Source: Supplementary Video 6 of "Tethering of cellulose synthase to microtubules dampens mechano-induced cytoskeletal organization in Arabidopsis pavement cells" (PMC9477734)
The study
The authors use live imaging of the cotyledon epidermis of Arabidopsis to ask how cellulose synthase complexes (CSCs) at the plasma membrane and cortical microtubules are related to each other, to pavement cell shape and to mechanical stress.

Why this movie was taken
Cells were ablated with a syringe needle tip to alter tissue-scale mechanical stress, and neighbouring pavement cells were filmed. The cotyledon (48 h stage, no mutation named) expresses mCHERRY-TUA5 (microtubules, magenta, left column) and GFP-CESA3 (cellulose synthase, green, middle column). The right column shows computer-detected CSC spots as a developing average projection: it builds up over the movie, so spots that move come to draw tracks. Rows, top to bottom: 0, 3 and 6 h after ablation, same region; each row is its own short time-lapse, played together. Yellow lines: approximate cell outlines; dashed line and asterisk: ablation site. Spinning disk, surface projections, 1 min per frame, clock 0 to 15 min. Scale bar 10 µm.

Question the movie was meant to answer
How are microtubules and CSCs arranged, and how do the CSCs behave, in cells beside an ablation at different times after it?

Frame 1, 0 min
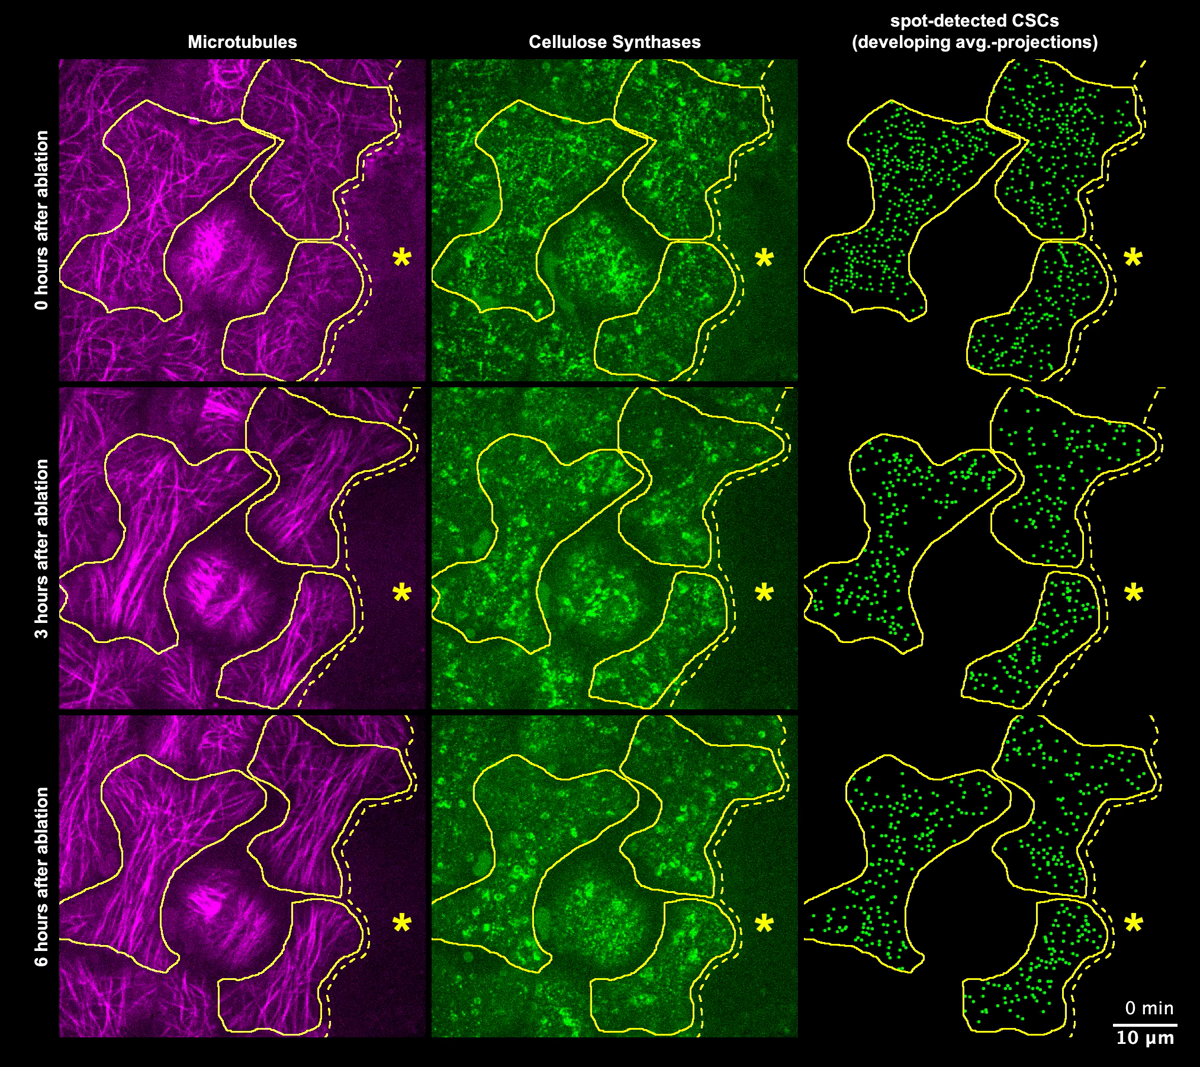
These are pavement cells of the young cotyledon epidermis, a turgid sheet whose outer walls carry tension. At the plasma membrane, CSCs spin glucan chains into cellulose microfibrils, and work in other tissues shows that polymerisation pushes each complex forward, often along a cortical microtubule to which CSI1 links it. Aligned arrays can thus direct wall reinforcement. Killing a cell removes its load-bearing contribution, and tension is expected to become circumferential around the gap. The experiment asks whether microtubules and CSCs both follow that change.

Just after ablation, the neighbours still hold a fine microtubule mesh with mixed orientations, beside a wound that has lost mCHERRY-TUA5 and GFP-CESA3 signal. By 3 h the same cells have built thick, roughly parallel bundles running broadly along the wound edge, and at 6 h this order persists, including in the cell one position back. Dense CESA3 puncta at 0 h give way to fewer detected spots and more conspicuous ring-shaped bodies, probably Golgi, which could mean less CESA3 at the membrane, although focus or bleaching could contribute. The rounded cell among them is probably of the stomatal lineage. The CSC spots are still isolated points, so their direction and speed cannot be read yet.

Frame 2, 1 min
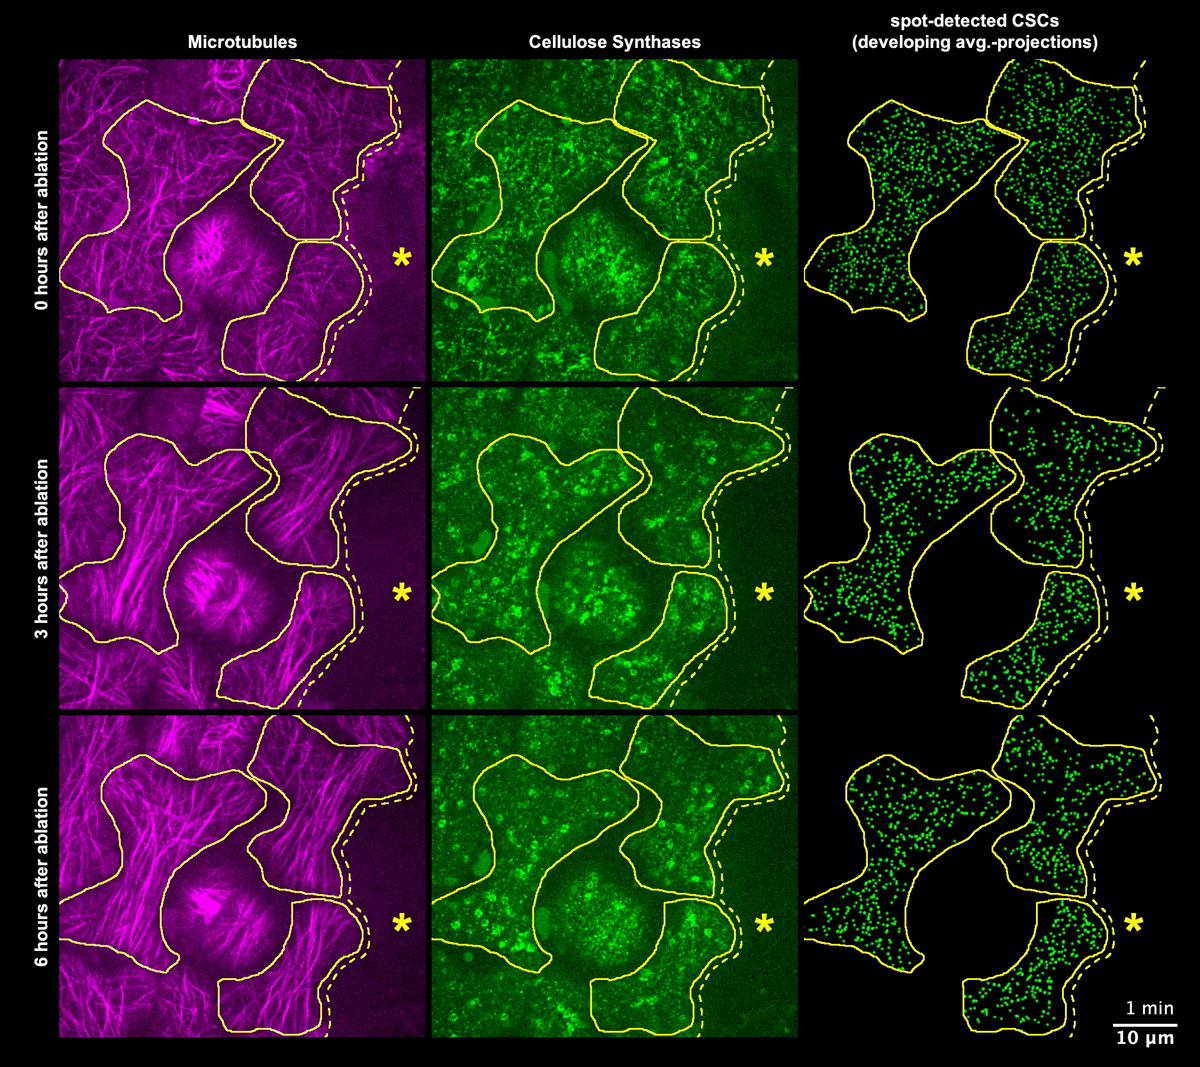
Within one minute the cells keep their microtubule arrays but shuffle their CESA3-carrying organelles. The 3 h and 6 h bundles hold their course along the wound edge and the 0 h mesh stays mixed, with only fine strands differing. Individual microtubules can grow micrometres per minute in other studies, so stable bundle orientation probably reflects continual replacement within an array that reorients over hours.

The ring-shaped bodies change position and grouping between frames, too fast for synthesis-driven CSC movement, which supports their being Golgi carried by actin-myosin streaming. Rings also show clearly at 0 h now, in a lobe of the cell farther from the wound, so their prominence at later times is weaker evidence for CESA3 loss from the membrane than I suggested.

Detected spots have accumulated in all rows without forming tracks. At the few hundred nanometres per minute known elsewhere, a CSC would barely clear its previous spot, so the separate additions are probably newly detected complexes, passing vesicles or detection noise.

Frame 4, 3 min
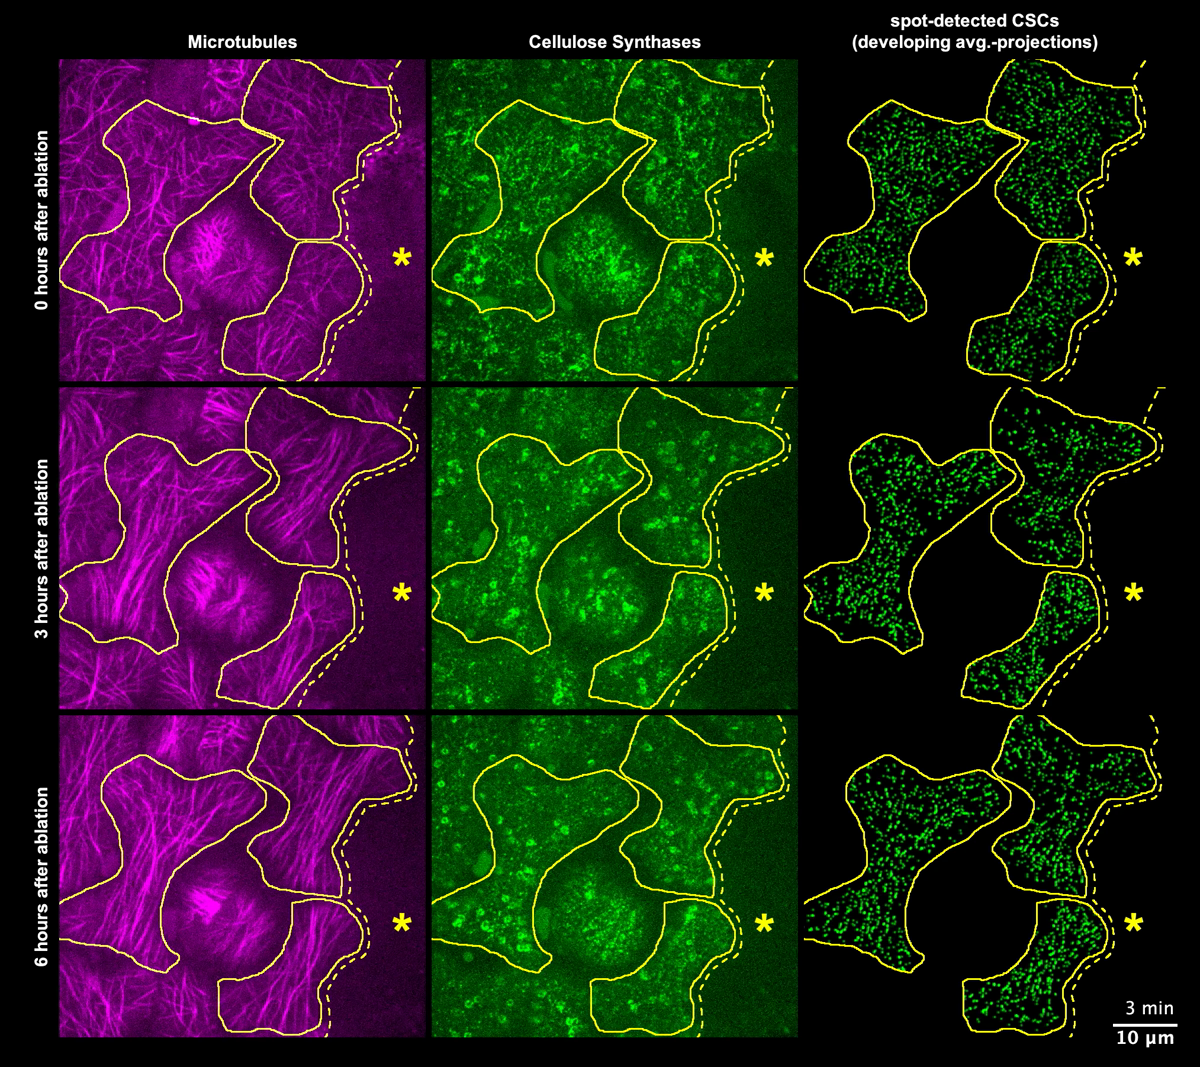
The CSCs now behave differently at the different times after wounding. At 3 and 6 h, puncta shift slowly along the membrane and their detected spots stretch into short dashes: the typical displacement since the start is about 0.25 to 0.45 µm, near 100 nm per minute. That is slower than the roughly 190 nm per minute reported for unwounded young cotyledon cells [PMC10043484], but fits complexes that are still making cellulose. At 0 h puncta have shifted less than 0.2 µm, and in the last two minutes many hold their places, so the denser spots there are mainly repeated detections of nearby, barely moving complexes. Complexes beside the fresh wound seem to be stalling. The dashes are too short to show convincingly whether CSC paths follow the microtubules.

The CESA3-carrying bodies regroup from minute to minute, clearly so in the rounded cell and its neighbours at 3 h, whereas the dashes lengthen gradually, separating probable Golgi transport from membrane CSC motion. The microtubule arrays keep their orientation, mixed at 0 h and broadly along the wound edge at 3 and 6 h.

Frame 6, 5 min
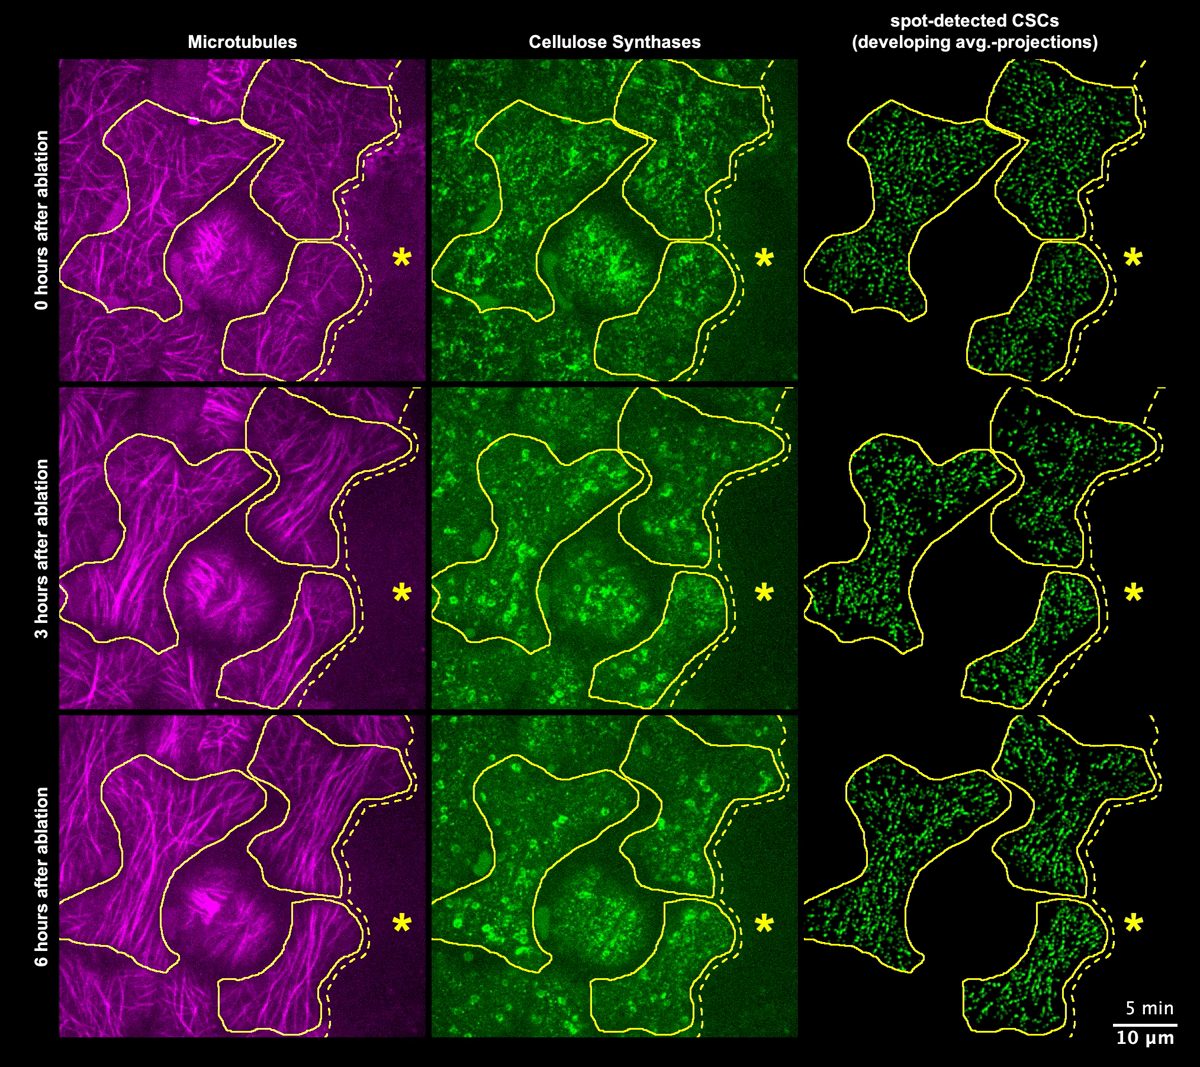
The CSCs beside the fresh wound have all but stopped, while those at 3 and 6 h keep travelling. Between 3 and 5 min most CESA3 puncta at 0 h stay exactly where they were, so their detected spots sharpen in place instead of growing into paths. Because polymerisation is thought to drive CSC movement, this suggests that ablation has stalled cellulose synthesis in the neighbours, although a loss of movement does not directly measure synthesis. At 3 and 6 h puncta move a further 0.1 to 0.2 µm. In the small wound-edge cell at 6 h, some dashes now seem to line up with the microtubule bundles along its length, a first hint that CSCs follow the reorganised array, but they are still too short to rule out chance alignment.

The microtubule arrays hold their orientation. CESA3-carrying rings keep regrouping at 3 and 6 h, including in the rounded cell at 3 h, but shift less in the outlined cells at 0 h. A smooth oval body at the inner cell's margin, possibly a plastid, stays put, so this is organelle transport, probably of Golgi, rather than tissue drift.

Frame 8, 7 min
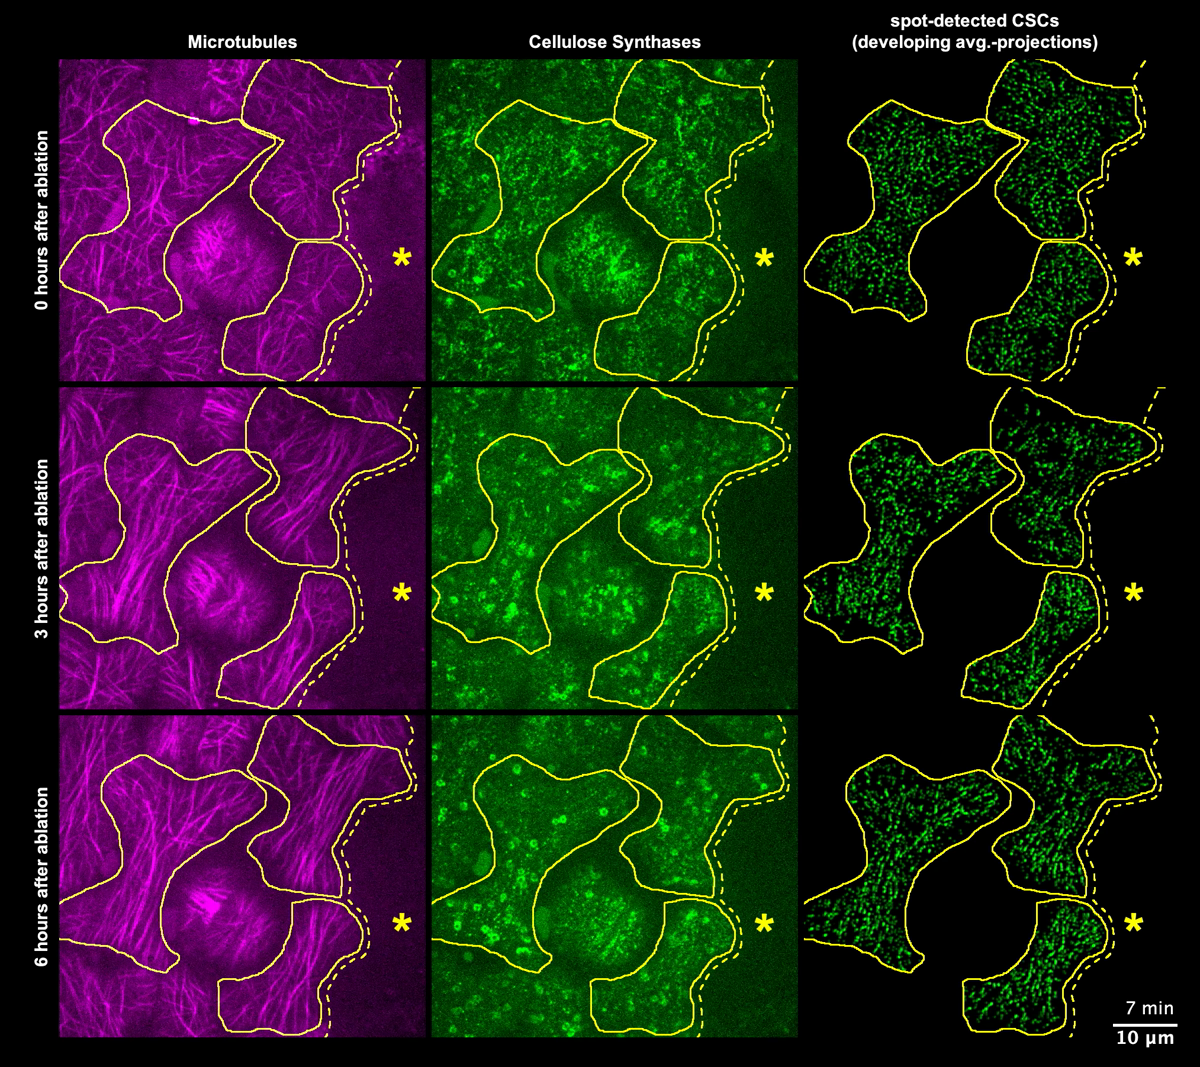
The CSCs at 3 and 6 h continue their slow advance, and their paths now agree better with the microtubule arrays. At 6 h dashes in all three outlined cells run within about 10 degrees of the local bundles, strengthening the earlier hint of guidance, and at 3 h the inner and upper wound-edge cells show nearly the same agreement. At 0 h puncta stay in place and draw no directed paths. Because the template hardly moves within each recording, this fits microtubules steering synthesis once CSCs are mobile, though parallel alignment alone cannot exclude complexes following existing microfibrils.

The 3 h response looks uneven within one cell: the small wound-edge cell has bundles along its lower part but a finer mesh in its upper lobe, whereas at 6 h bundles reach further through it. Its CSC paths are correspondingly less aligned. That lobe also holds dense small CESA3 puncta, so CESA3 loss from the membrane is not uniform, if it occurs at all.

Probable Golgi bodies in the upper wound-edge cell at 3 h gather into a tighter cluster by 7 min, which could concentrate CSC delivery locally, but no delivery is resolved.

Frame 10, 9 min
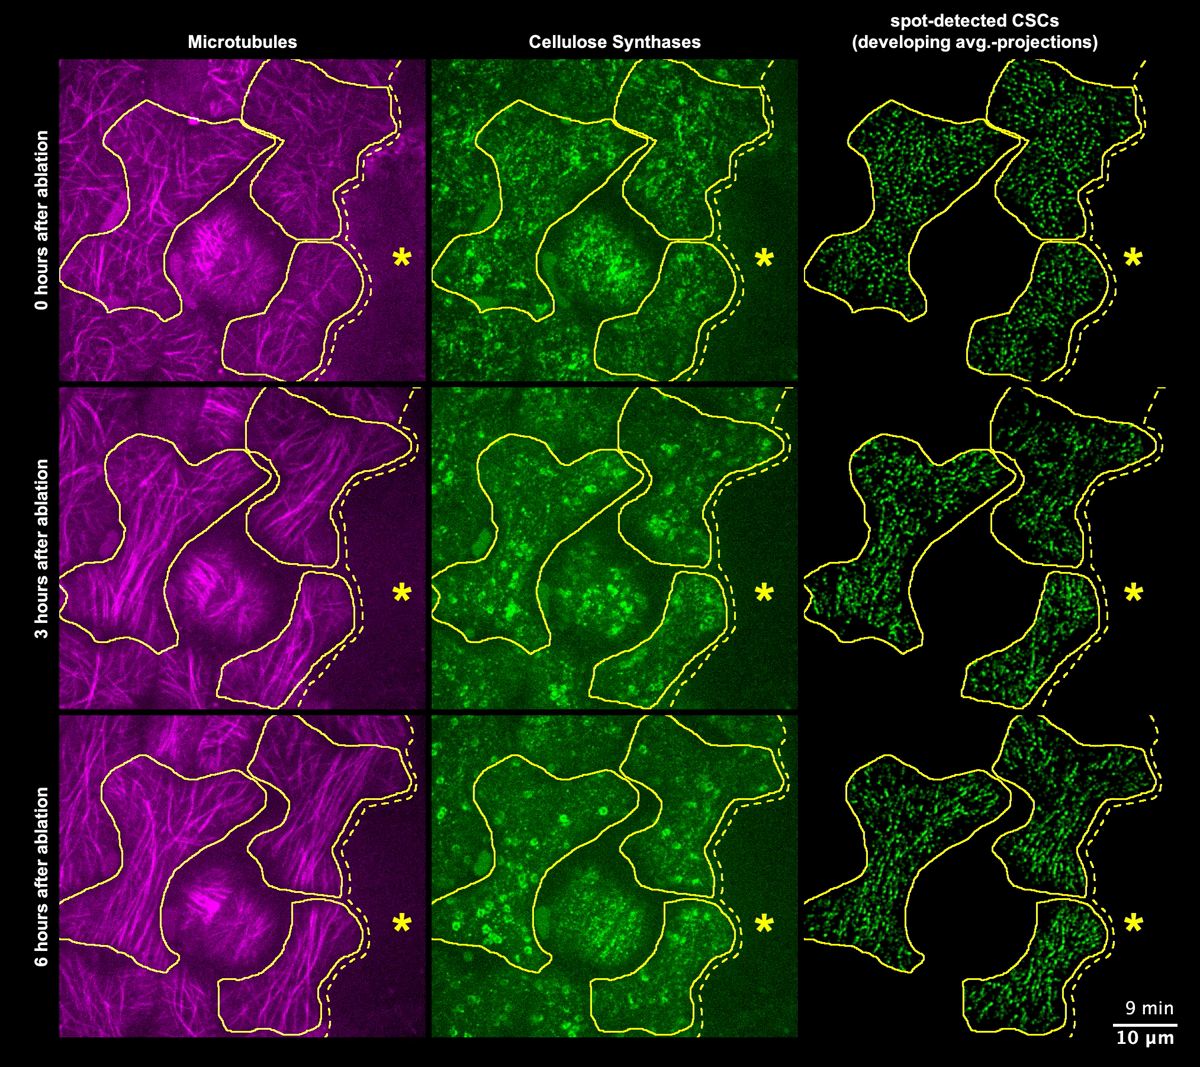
CSC paths at 3 and 6 h are extending slowly, while the 0 h complexes remain parked. Moving complexes now cover roughly 0.2 to 0.3 µm in four minutes, about 50 to 80 nm per minute, less than at the start of these recordings, so two more minutes add little visible length. Early loss of complexes is a less likely reason, because CSCs in unwounded young cotyledon cells stay at the membrane for about 20 min [PMC10043484]. The dashes still run with the bundles at 6 h, and increasingly so at 3 h.

The rounded cell at 6 h offers some support outside the tracked cells. Its CESA3 signal is mainly fine puncta lying in faint oblique rows, roughly like its microtubules, whereas the same cell at 3 h is crowded with rings. This suggests CESA3 shifts between organelles and membrane, though focal depth could contribute.

At 3 h, the probable Golgi cluster in the upper wound-edge cell remains in the same region but becomes rounder, while rings thin out in the lower part of the small wound-edge cell. Some organelles therefore pause locally while others are carried off, as the microtubule arrays keep their orientation.

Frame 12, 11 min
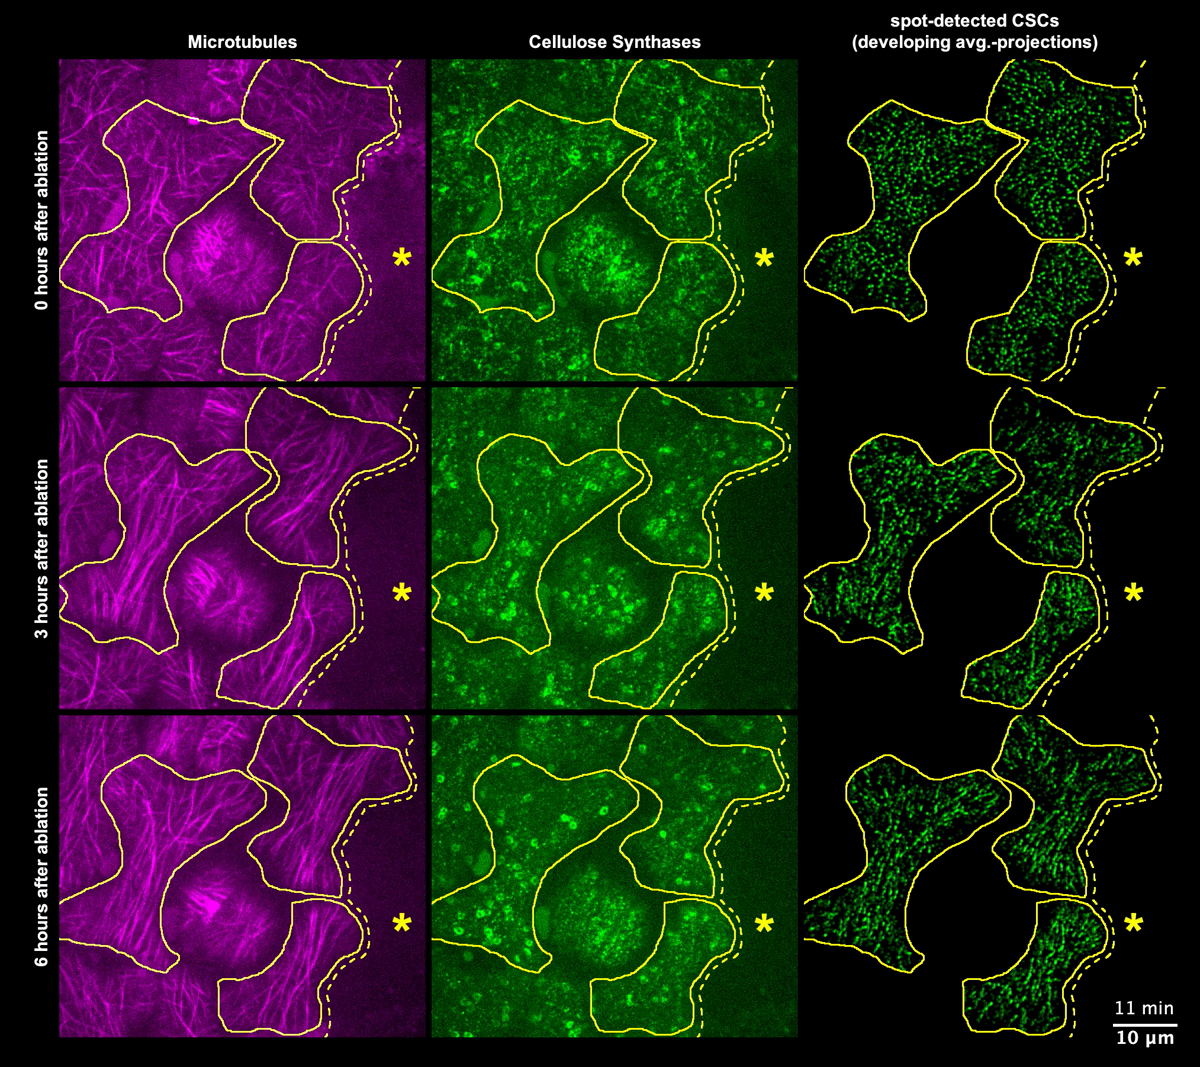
The CSCs at 6 h have now drawn a map that follows local changes in the microtubule array. In the inner cell, one position back from the wound, dashes run lengthwise through the narrow neck and turn obliquely into the arm that points toward the wound-edge cells, as the bundles fan out there. Matching a bend within one cell supports guidance better than overall parallelism, although existing microfibrils or a shared stress pattern could still produce it. At 3 h the paths are less sharply drawn, yet they also follow their local bundles to within about 13 degrees in all three outlined cells. CSCs are therefore mobile and on the new array at both later times. At 0 h stalled puncta give no directed paths over the mixed mesh.

CESA3-carrying bodies change modestly over these two minutes. The probable Golgi cluster in the upper wound-edge cell at 3 h remains as a clump of rings, and a rosette of bodies in the inner cell's lower lobe at 0 h also stays in place. Individual microtubule strands shift slightly, but each array keeps its orientation.

